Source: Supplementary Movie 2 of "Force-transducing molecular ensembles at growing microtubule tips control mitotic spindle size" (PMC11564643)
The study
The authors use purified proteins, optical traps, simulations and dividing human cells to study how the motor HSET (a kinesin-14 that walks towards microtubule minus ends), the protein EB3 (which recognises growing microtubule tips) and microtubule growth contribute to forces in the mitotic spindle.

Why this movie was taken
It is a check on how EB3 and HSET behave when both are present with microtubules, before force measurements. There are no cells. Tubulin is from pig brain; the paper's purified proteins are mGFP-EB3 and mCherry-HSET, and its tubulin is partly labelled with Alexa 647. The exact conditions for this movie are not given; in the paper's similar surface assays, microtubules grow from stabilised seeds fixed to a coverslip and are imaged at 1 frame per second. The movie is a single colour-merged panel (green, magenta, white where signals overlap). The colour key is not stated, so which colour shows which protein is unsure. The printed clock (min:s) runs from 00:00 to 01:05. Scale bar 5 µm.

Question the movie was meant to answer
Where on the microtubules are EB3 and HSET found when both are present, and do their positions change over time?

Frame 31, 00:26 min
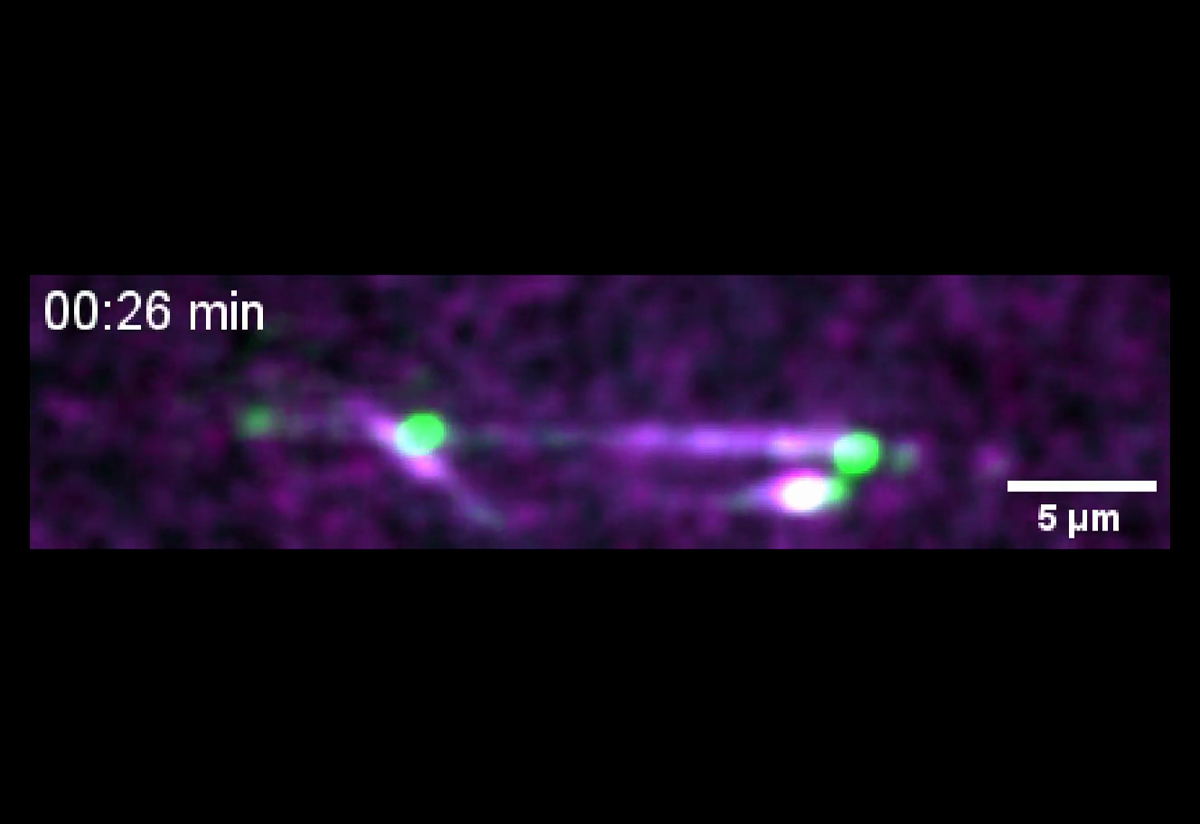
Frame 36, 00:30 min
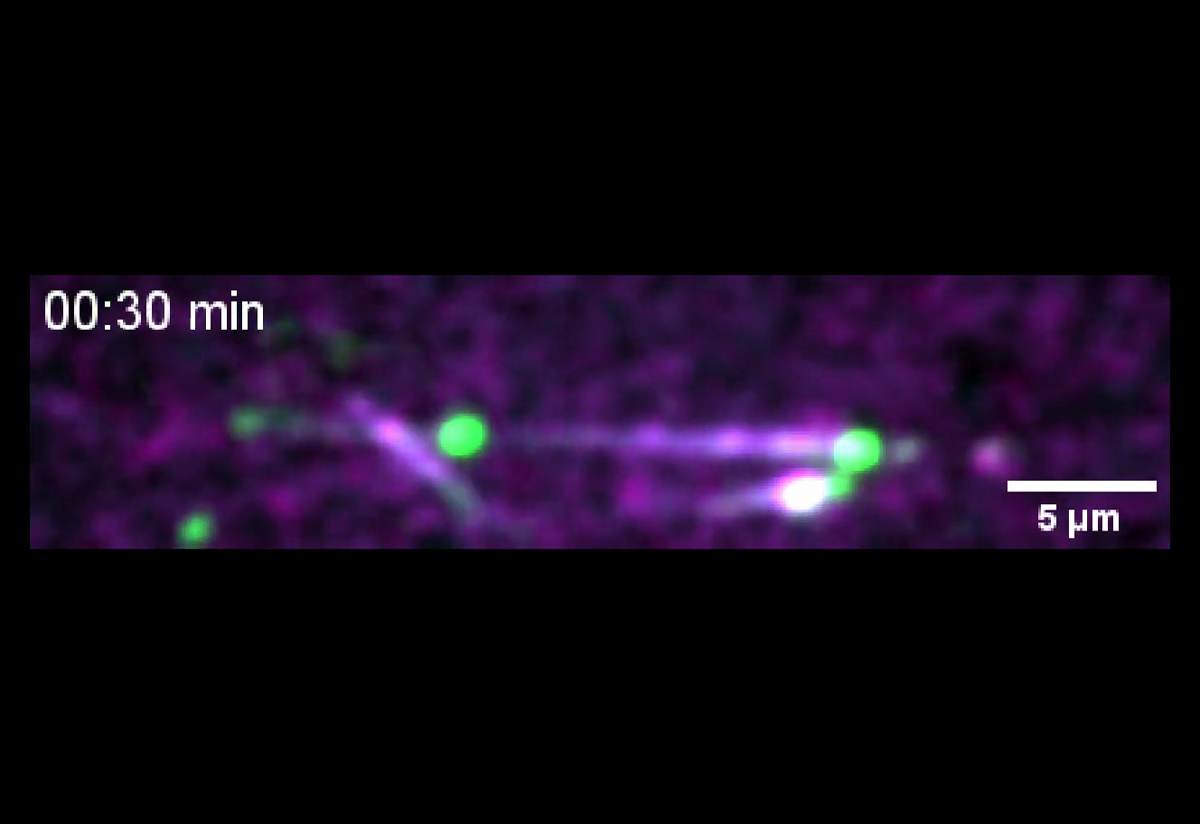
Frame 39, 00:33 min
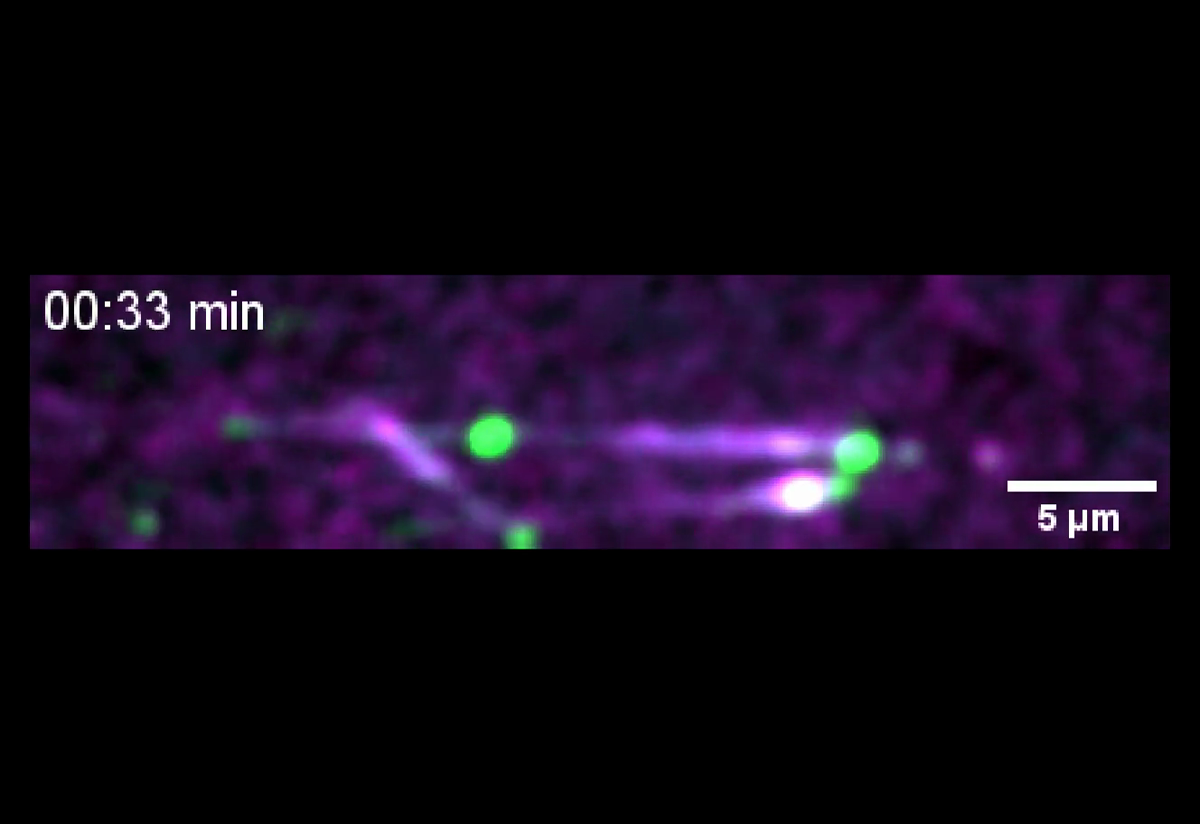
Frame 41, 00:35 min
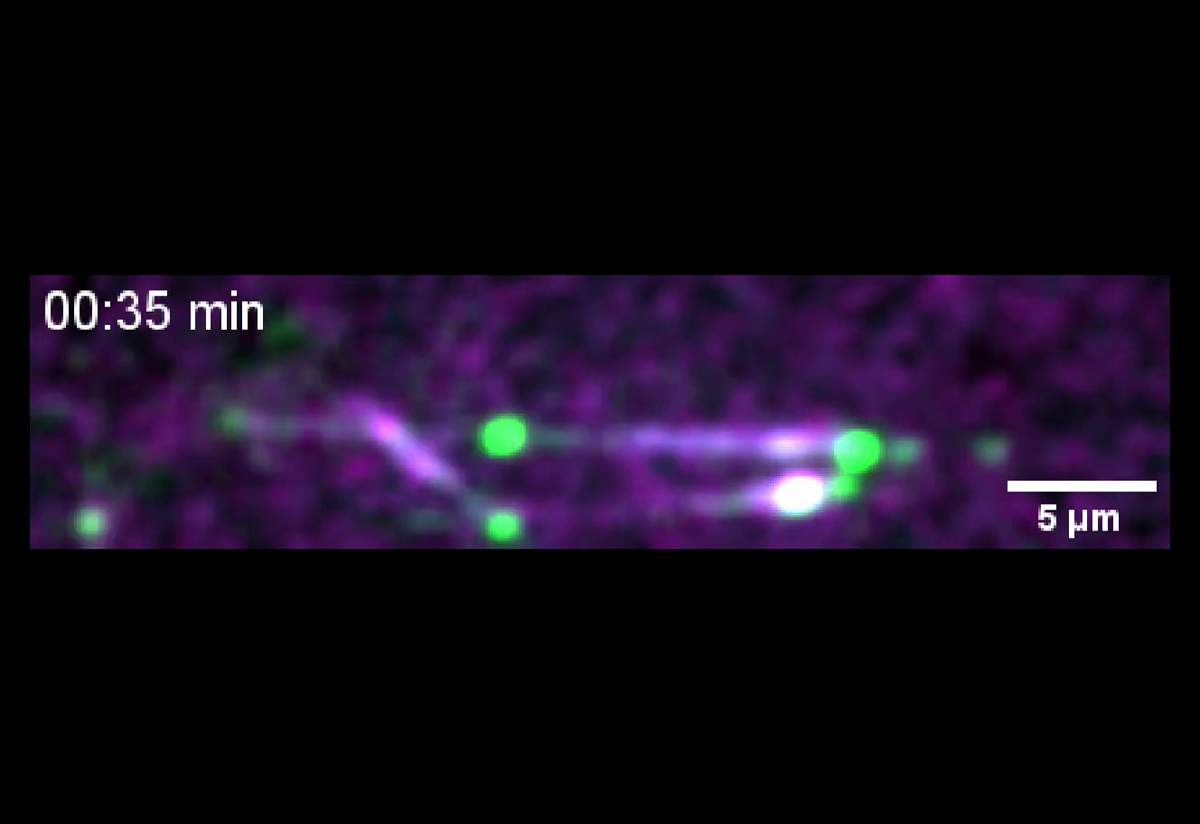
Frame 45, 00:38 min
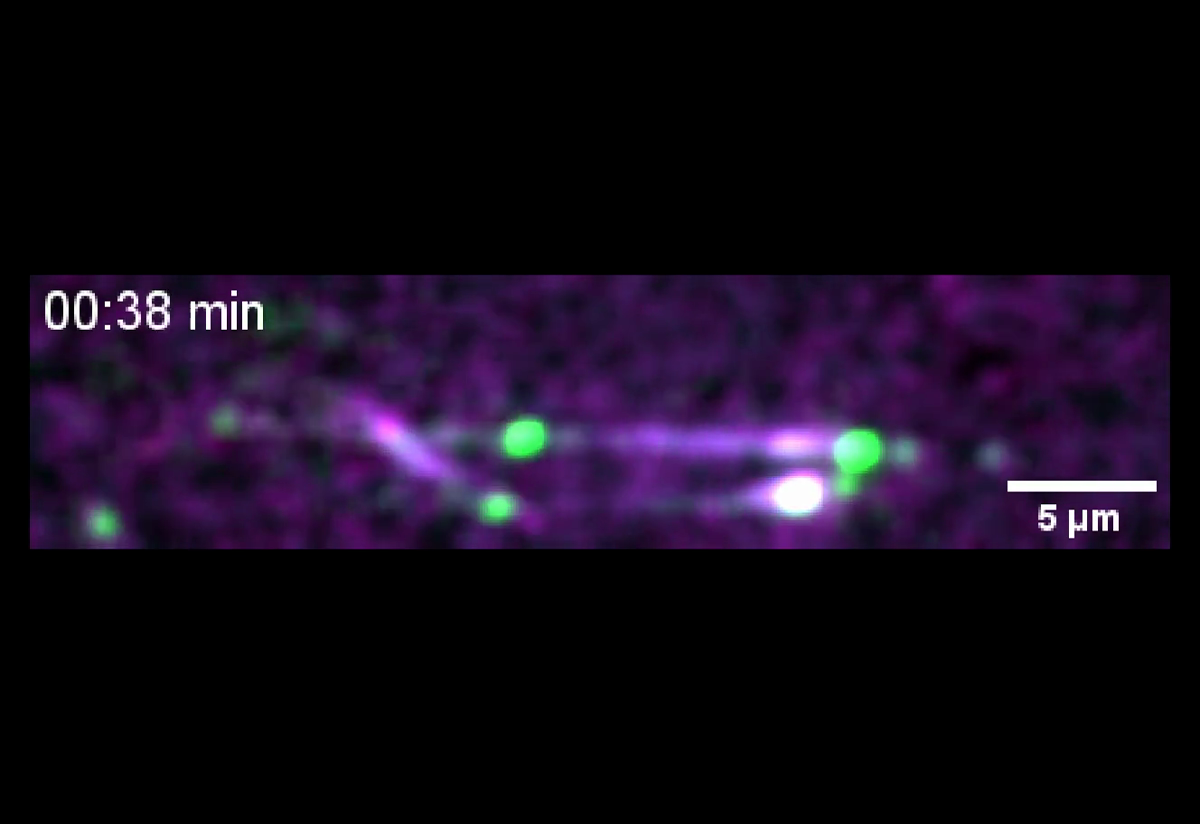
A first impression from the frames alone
A bright EB3-rich body is hauled about 11 µm in one direction and becomes richer in HSET label on the way. Frames: the cluster appears already bright at 22 s and travels about 11 µm by 65 s without a clear reversal, opposite to the growing tip. It is nearly pure EB3-like signal at 26-36 s. It turns paler from about 49-53 s and is palest and longest along the filament at 59-65 s. Known: HSET walks toward minus ends, and EB proteins are usually tip trackers, not minus-end cargo. Inference: a few HSET motors could move a large EB3 body, which then collects more HSET by sweeping it off the lattice. The lattice behind it often looks no brighter than before, which would fit sweeping, but HSET beneath the cluster could also make it look paler.

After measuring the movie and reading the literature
EB3 blob hauled along microtubule by HSET
In one of one such event, a bright blob of the tip-binding protein EB3 is carried steadily about 11 micrometres (by the movie's scale bar) away from the growing end; motor label in it rises modestly, but blobs that were not being hauled gain label too and the track behind is not emptied, so the gain cannot be put down to the journey.

What cannot be shown comes first. There is one running body in one movie, no recording without HSET or ATP, and green is saturated in it. A key comparison came out against the reader's idea: three of three other bright EB3 bodies that were not being hauled also gained red label, though without lattice correction. A gain during the run is therefore not evidence of a gain because of it.

HSET walks to minus ends and EB3 sits at growing plus ends, so an EB3 body leaving a growing tip must be carried. The run itself is firm. The body arrives in one frame at 22 s and covers 11.1 µm by 65 s, with 43 of 43 one-second steps in one direction, at 0.25 µm/s, while the EB3-marked tip grows the other way at 0.094 µm/s. Tubulin landmarks stay put.

Red, the cleanest HSET signal, roughly doubles in the body, but about three quarters of that is brighter track underneath. With the earlier lattice fitted out, a red excess remains throughout: 23 to 36 levels until 51 s, about 53 later. Four other lattice corrections agree on a rise and body-free moving boxes show none. Bleed-through is at most about 10 levels. Yet the rise before the HSET-rich stretch is weak (p=0.016 to 0.29), there is none on it, and the excess relative to the track falls. The body was never pure EB3. Behind it the track is slightly brighter at most positions, so sweeping is not supported.

I therefore read it as an HSET-containing EB3 assembly driven by HSET, whose motor label follows its surroundings. HSET as the engine is inferred, by the authors as well.

The paper made this movie to show this transport, and Supplementary Fig. 1d is its mirrored kymograph, with a faint HSET streak. Left undiscussed are the change in HSET, the intact track, and the speed: 2.7 times tip growth under either scale bar, although single HSET is said to be slower than growth. The kymograph bar differs from the movie's about 2.5-fold, and the paper's own growth rates do not decide between them. Fast multi-motor HSET clusters are known with tubulin (PMC6037785) and CDK5RAP2 (PMC13159102). Figures 2a and S2a and Movie 4 show EB3 on tips only.

The event is thus in the paper, sweeping is not supported, and the HSET gain is a weak single case. Unsaturated channels from several bodies, running and still, would settle it.

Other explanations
1. Gain by time or by field-wide change, not travel. For: 3 of 3 other EB3 bodies also gain raw red; Supplementary Fig. 2e gives HSET exchange at overlap tips of about 18 s. Against: background red is flat, 44-48, and the other bodies are not lattice-corrected. About 45%.
2. Apparent only: more HSET on the track underneath, perhaps nonlinearly displayed. For: explains three quarters of the raw rise; excess relative to lattice falls. Against: absolute excess rises with five lattice corrections. About 35%.
3. Loading by travel onto HSET-rich lattice without clearing it. For: step up at x>620 px. Against: rival 1. About 12%.
4. Sweeping. Against: usually slightly more red behind; losses under about 5 levels not excluded. About 6%.
5. GFP bleed-through. Against: only 5.5-11 at 34-36 s. About 2%.
For the run itself: diffusion, flow or drift is excluded by 43 of 43 steps (under 2%); gliding or shrinkage by stationary tubulin features (under 3%).

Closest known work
PMC11564643 (source, opened): same event, transport reported and plotted.
PMC6037785 (opened): nearest outside work; HSET with soluble tubulin forms multi-motor clusters moving at 8.9 µm/min (0.15 µm/s), run 4.2 µm. Same: fast, long runs of HSET clusters. Differs: cargo is tubulin.
PMC13159102 (opened, 2026): HSET carries CDK5RAP2 condensates 7.4 µm on average, speed not falling with size, HSET co-moving. Differs: cargo.
PMC13265731 (opened): IFT52/70 oligomerises HSET and makes it processive; cites the EB homologue Mal3 as possibly doing likewise.
PMC12661437 (abstract in search; keyword read gave no match): EB3 phase-separates readily.
Left as new: only the measured time course of HSET in one running EB3 body, lack of depletion behind it, and its speed relative to the tip. Fast multi-motor runs are already known.

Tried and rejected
HSET/EB3 ratio: green clipped. Raw paling as enrichment: mostly lattice. Sweeping: no depletion. Enrichment through travel: 3 of 3 other bodies also gain red, and excess over lattice does not rise in relative terms. Tubulin cargo by B-R: no excess at 33-48 s, blue clips later. Lower-left body as bleed-through standard: its red varies 29-125, so it holds HSET. Speed of the second HSET spot: tracking too noisy. My earlier inference that the kymograph bar is the wrong one: withdrawn after Supplementary Fig. 2f. Movie 4 as a repeat: only tip-following bodies.

